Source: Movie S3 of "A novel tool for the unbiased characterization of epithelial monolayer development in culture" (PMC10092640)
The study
The authors grow MDCK (dog kidney epithelial) cells on collagen-coated slides and build an image analysis tool, ALAn, that sorts cultured layers into architecture classes from the positions of nuclei and the distribution of actin along the apical-basal axis. The organized classes are called Immature, Intermediate and Mature; Mature is defined by flat apical surfaces. They then compare the properties of cells in these classes.

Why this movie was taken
It is one of three live movies, one per organized class, used to compare cell behaviour in the tissue plane. This one shows a layer that appears Mature; no drug treatment is described. Membranes are stained with the lipid dye CellMask and appear dark on a light background (inverted grey). Single panel, top-down view, Leica SP5 confocal, 40× oil objective. One frame every 10 min, 66 frames, so roughly 11 h. No clock or scale bar is visible in the first and last frames.

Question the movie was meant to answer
How much do cells in this layer move, and how often, if at all, do they exchange neighbours over the recording?

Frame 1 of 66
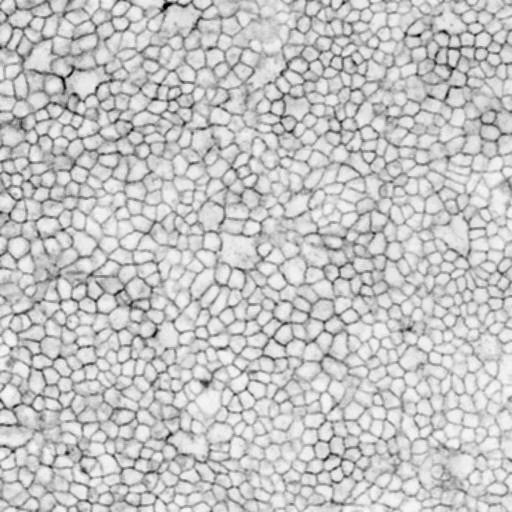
MDCK cells, which come from kidney tubule, have packed into a confluent sheet here, each pressed against its neighbours on every side. CellMask sits in the plasma membranes, so each outline is two apposed membranes and the net they form is a map of who touches whom. In MDCK generally, E-cadherin junctions coupled to cortical actomyosin hold the cells together and set border tension, while integrins grip the collagen below. Sparse layers flow and swap partners; as cells divide and crowd, growth and migration slow and the sheet tends to jam. To exchange neighbours, a cell pair must shrink its shared border to a point and let a new border grow between the cells flanking it, so the recording asks whether cells in a Mature layer still pay that mechanical cost.

At the start the sheet is crowded and essentially continuous, mostly small, compact polygons meeting at three-way vertices, a geometry compatible with a jammed state. It is not uniform: a few broad, pale cells or regions sit among much smaller ones, some edged by heavier membrane staining. These may be spread or polyploid cells, or places where the optical plane cuts the layer at another height. One frame cannot show whether anything moves; these irregular patches will serve as landmarks.

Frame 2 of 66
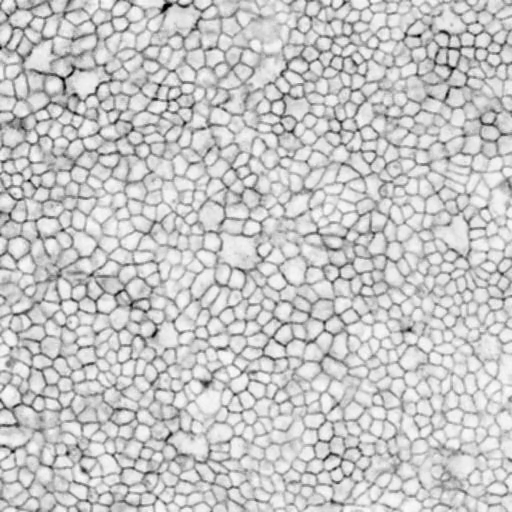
Over these ten minutes the sheet holds its arrangement. Cells around the broad pale landmarks keep the same partners, and in the region that differs most I can match cells one to one, with no border clearly shrinking to a point and no new border opening. The small differences are slight bends in borders and membranes that look a little crisper in places, which could be a minor shift in focus through the layer rather than remodelling.

Holding still does not mean the junctions are inactive. In epithelia generally, actomyosin pulls on borders over minutes, but adhesion and the resistance of packed neighbours usually return them to near their starting length. That probably applies here, though one interval cannot show it. The evidence for jamming is still weak: migrating MDCK cells in sparser layers typically cover only a fraction of a cell width in ten minutes, and neighbour exchange can take longer than that.

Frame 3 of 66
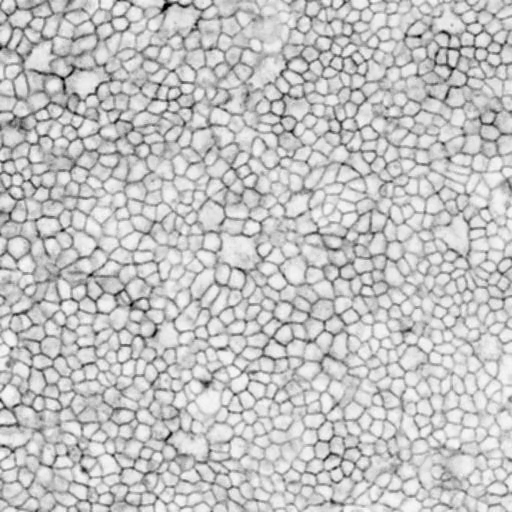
The sheet again keeps its contacts: around the broad pale cells, and among the small cells below them, I can match each clear outline to its predecessor, with no convincing neighbour exchange, division or cell loss. Borders bend and shift by only a small fraction of a cell width, with no shared drift, so these cells are neither flowing together nor sliding past one another at a rate visible in twenty minutes. A few patches turn greyer or blur, which fits a slight change in the height at which the optical plane cuts the cells better than junctions being lost.

The heavily stained, scalloped edge of one broad pale cell also persists, with small neighbours bulging into it. That makes it a lasting feature rather than a passing protrusion. The bulging probably reflects a local imbalance of pressure or border tension, or a difference in cell height, which a top-down membrane stain cannot separate.

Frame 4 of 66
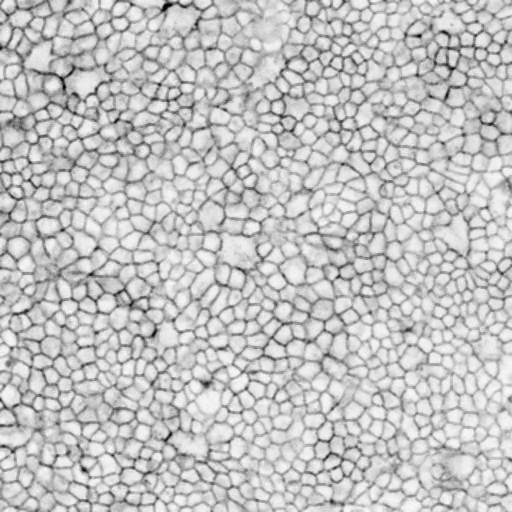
The sheet keeps its contacts for a third interval. Toward the right edge, the cells around the tapered pale cell, including the short stack of narrow cells along its side, keep the same partners, and I see no border collapsing to a point. Thirty minutes of small bends without accumulated displacement fits cells held in place by their neighbours, though slow exchanges could still follow.

A small ring of membrane lies beside the broad pale area near the lower right corner, and it has held the same place and size since the first frame. That persistence fits a small cell, perhaps rounded or cut near its top, better than a fragment just being shed. Surrounding cells have not drawn into a rosette, as they typically do when a neighbour is extruded, so nothing here shows an extrusion.

An arched border also still encloses a cluster of cells near the tapered cell. It may mark a slight bulge in the sheet, since MDCK layers can trap pumped fluid beneath them, but height is not measured here. A blurred patch at the top edge, where borders are hard to resolve, may be another such place.

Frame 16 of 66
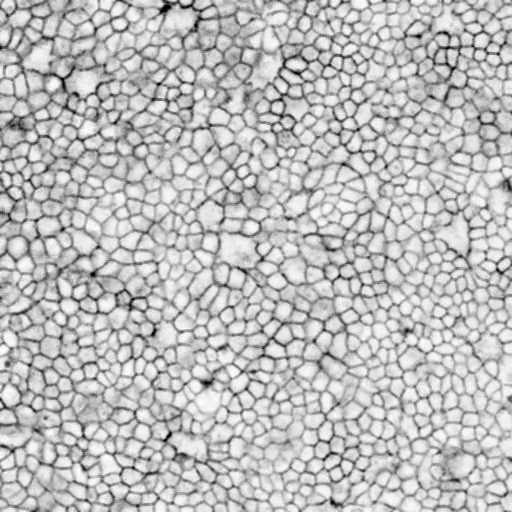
Most of the MDCK sheet stays locked in place over these two hours, a stronger test of jamming than the ten-minute intervals, but the top edge does not stay quiet. There a patch several cells wide grows paler and loses its borders until about 80 to 100 minutes into the recording. Over the next hour the borders return, outlining neighbours that taper inward. The patch may have been a bulge that lifted membranes out of the optical plane and then settled, or a swollen or departing cell that neighbours are closing over; a top-down stain cannot decide.

Near the bottom edge, below the scalloped pale cell, the short border between two cells shrinks nearly to a point as a wedge-shaped neighbour pushes its tip between them. That is the opening half of a neighbour exchange, so the arrest is not absolute. It takes over an hour, which fits contacts that remodel only slowly against adhesion and crowding.

Elsewhere the broad pale cells and arched cluster keep their places and I find no division. Outlines darken across the whole field, probably through dye uptake, so this need not mean stronger junctions. The ring near the lower right corner persists beside a grey smudge, with no rosette around it.

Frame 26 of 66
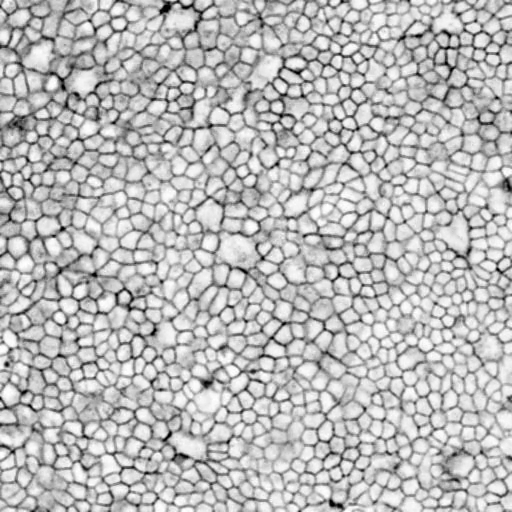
The sheet remains mechanically arrested over another hour and forty minutes, with two slow local exceptions. The broad pale cells, the arched cluster and the narrow stack beside the tapered cell keep their places, and nearly all small cells keep their partners.

At the top edge, where the blurred patch cleared, the tapering neighbours now meet. From about 3 h 10 min their borders converge on a dense point that keeps darkening. This multicellular vertex may have been drawn together by contraction over a departing cell, or left when a raised part of the sheet settled back into plane. I cannot identify a cell that left, so extrusion is possible but not shown.

Near the bottom edge, the wedge-shaped cell below the scalloped pale cell now reaches the border above it and holds apart the two cells that used to touch. That probably completes a neighbour exchange, though one optical plane could hide a contact higher or lower down.

One dense spot among the small cells on the right has faded, so such spots need not be permanent. The smudge in the lower right darkens beside its small persistent ring, and its nature remains unresolved.

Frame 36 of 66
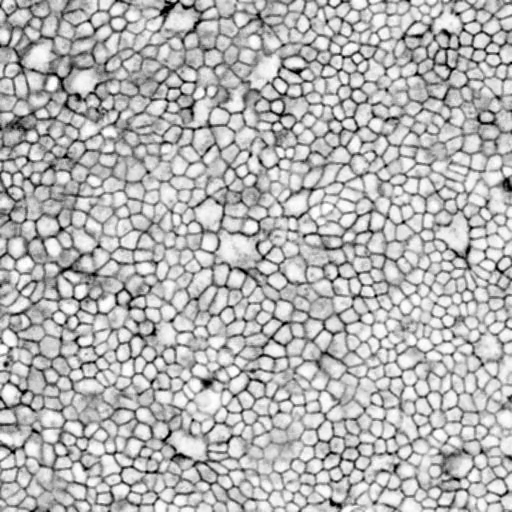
A cell divides inside the arrested sheet at about 5 h 30 min, the first division I can follow. Among the small cells on the right, near where the dense spot faded, a grey cell rounds up, and within ten minutes new border crosses it; two daughters then sit side by side with small dense bodies inside. The bodies are probably internalised dye in endosomes, and the neighbours stay where they were. In MDCK layers, a rounding cell makes room by cortical contraction and internal pressure [PMC4696517], so division can proceed without the sheet flowing.

Elsewhere the broad pale cells, arched cluster and narrow stack keep their places almost six hours in, and I find no further completed neighbour exchange.

Just below a broad pale cell in the upper left, a small grey cell has lost its clean outline to irregular, granular membrane that persists over several time points. It may be blebbing or dying, or its apical membrane may be folding; no gap opens and no rosette forms, so extrusion is not shown.

The convergence near the top edge stays dense and darkens further, so the multicellular vertex is a lasting structure, still without an identifiable lost cell.

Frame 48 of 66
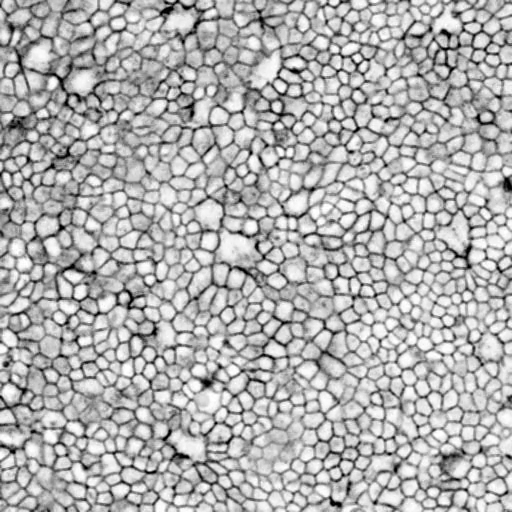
Two more cells divide while the MDCK sheet stays arrested: one a few cells above the pale cell in the lower centre at about 6 h 20 min, the other above the arched cluster at about 7 h 20 min. Each mother rounds against its neighbours, and new border then separates two daughters that stay side by side. The broad pale cells and narrow stack keep their places, and typical displacements over these two hours are a small fraction of a cell width.

Two groups of four cells toward the lower left probably exchange neighbours. In each, a shared border has shrunk away over hours and the cells flanking it now touch. Such events are few and slow, which fits a sheet that creeps locally rather than flowing.

Membrane is rearranged elsewhere too. In the upper left, below the two broad pale cells, a few small cells acquire a dense, irregular patch that persists over several time points; folded apical membrane, a dying cell or a local tilt could explain it. Beside the arched cluster, one cell's clear area shrinks by roughly a third within a rim of denser membrane, perhaps apical constriction. The granular cell is still in place, which argues against rapid extrusion. The convergence near the top edge remains dense.

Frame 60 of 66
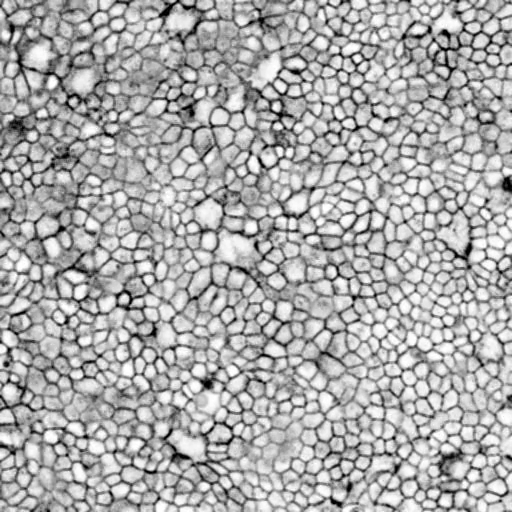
Cell division is now the most active process in the sheet, which otherwise holds its arrangement at almost ten hours. At about 9 h, a round, clear cell near the left edge pinches across its middle and becomes two daughters with small dense bodies inside. Below the second broad pale cell in the upper left, another compact, clear cell follows: it pinches at its waist and ten minutes later a dense new border separates two daughters, stacked above a small cell that was there beforehand. This sequence fits mitotic rounding, then an actomyosin furrow. A third cell, toward the lower right, is pinching now.

Farther down from the upper-left division, a clear cell has rounded with neighbours' borders meeting its rim, as mitotic cells do before they divide; apical constriction before extrusion is the less likely alternative.

Other cells change without dividing. The granular cell in the upper left has broken into dense granules, which favours death or blebbing without proving cell loss. Beside the arched cluster, the constricting cell is reduced to a small clear spot inside a dense rim. Elsewhere the broad pale cells, arched cluster and tapered cell stay in place and I find no further neighbour exchange, so remodelling stays local.

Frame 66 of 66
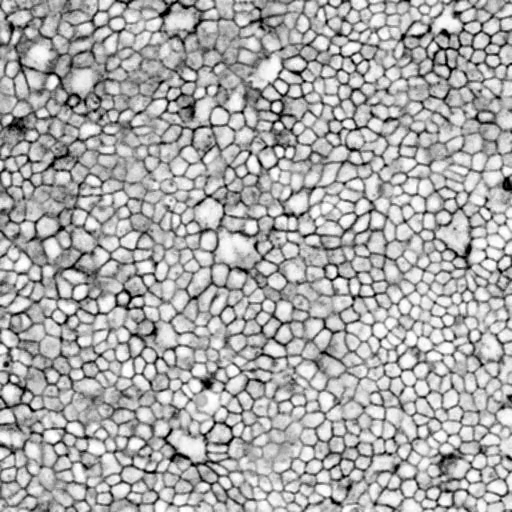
Two more cells divide in the last hour, again without loosening the sheet. To the left of the upper of the two central pale cells, the rounded clear cell narrows to a dumbbell at about 10 h and ten minutes later is two separate daughters. Small dense bodies appear inside both, probably dye-laden endosomes shared out at division, and both daughters remain at the end. Dying fragments would not be expected to keep two intact outlines of similar size. Toward the lower right, the pinched cell also finishes: a dense spot, perhaps where the furrow closed, marks the new contact between its daughters.

The upper-left division is confirmed too, since its two daughters keep separate outlines for another hour.

Cell loss remains unproved. Below the broad pale cell in the upper left, one small cell has become a thick, dense ring, and its neighbour holds dense material inside a rounded outline beside the granular cell. These may be shrinking or dying cells, but all are still in place.

Elsewhere the landmarks end the eleven hours almost where they began. The layer looks jammed rather than frozen: a few contacts have been exchanged slowly, and divisions, rather than migration, visibly add new ones.

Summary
Crowded MDCK cells behave here as a mechanically arrested sheet in which single cells still divide. CellMask outlines map their contacts. Adhesion, cortical tension and crowding are known to oppose rearrangement in epithelia, and probably do so here. Through the first 30 minutes (frames 1–4), borders bend without cells visibly exchanging partners. By 4 h 10 min (frame 26) and 7 h 50 min (frame 48), the broad pale cells, arched cluster and tapered cell still hold their places, and the kymograph's nearly level borders show the same stability along one line near the right edge to 10 h 50 min.

Change is local. A blurred patch at the top edge pales, clears by frame 16 and becomes a lasting dense vertex by frame 26. Seven cells clearly round, pinch and leave two daughters, at about frames 34, 39, 45, 55, 60, 61 and 62. I found none before 5 h 30 min. Membrane becomes dense or granular in other cells from about frame 36, but no cell loss is established. None of this sets the surrounding sheet flowing.

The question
Cells in this layer barely move. Of about 1,200 outlines, 1,049 could be followed from start to finish over ten hours, with a median displacement near one tenth of a cell width, nine in ten under a quarter, and no shared flow. At the same interval, patches of the companion Intermediate layer shift more than twice as far relative to cell size and only about half remain recognisable, against nine in ten here; the Immature layer moves further still.

Neighbour exchange is rare but probably not zero. Among roughly 2,500 contacts followed, three groups of four cells look convincing as slow exchanges, one near the bottom edge (about frames 6–20) and two in the lower left (about frames 33–48). One optical plane and blurred patches mean others could be missed, and a tip moving into the plane could mimic one, so this is not a rate. Divisions also change contacts without migration. This movie alone cannot show that Mature architecture causes the arrest.

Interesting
1. Membrane stain builds up at fixed sites. The kymograph shows one near the right edge darkening throughout, the tapered cell's tip becomes denser, and outlines darken everywhere. Folded membrane, trapped debris or dye uptake could explain this. The accumulation is clear; its cause is not. Z-stacks with ZO-1 or E-cadherin, and a dye pulse and washout, would help separate them.

2. Broad pale cells persist among much smaller neighbours, and one in the lower centre gains a smooth, round grey body, faint by about frame 36 and darker through frame 66. They could be polyploid or spread cells, or a raised part of the layer; the body could be a vacuole, an engulfed cell or something lying above. I am confident they persist, but not what they are. Nuclear labelling, DNA content and side views would test this.

3. Division continues in an arrested sheet, and all seven clear cases fall in the second half. The cause of that timing is unknown; dye, light, culture age or chance could contribute. Removal is less certain: the top-edge vertex may mark neighbours closing over a lost cell or a bulge settling, a cell beside the arched cluster constricts to about a quarter of its clear area, and dense rings in the upper left may be dying cells. My confidence is high for division and low for cell loss. Live histone and caspase reporters, with side views, would test whether loss balances division.

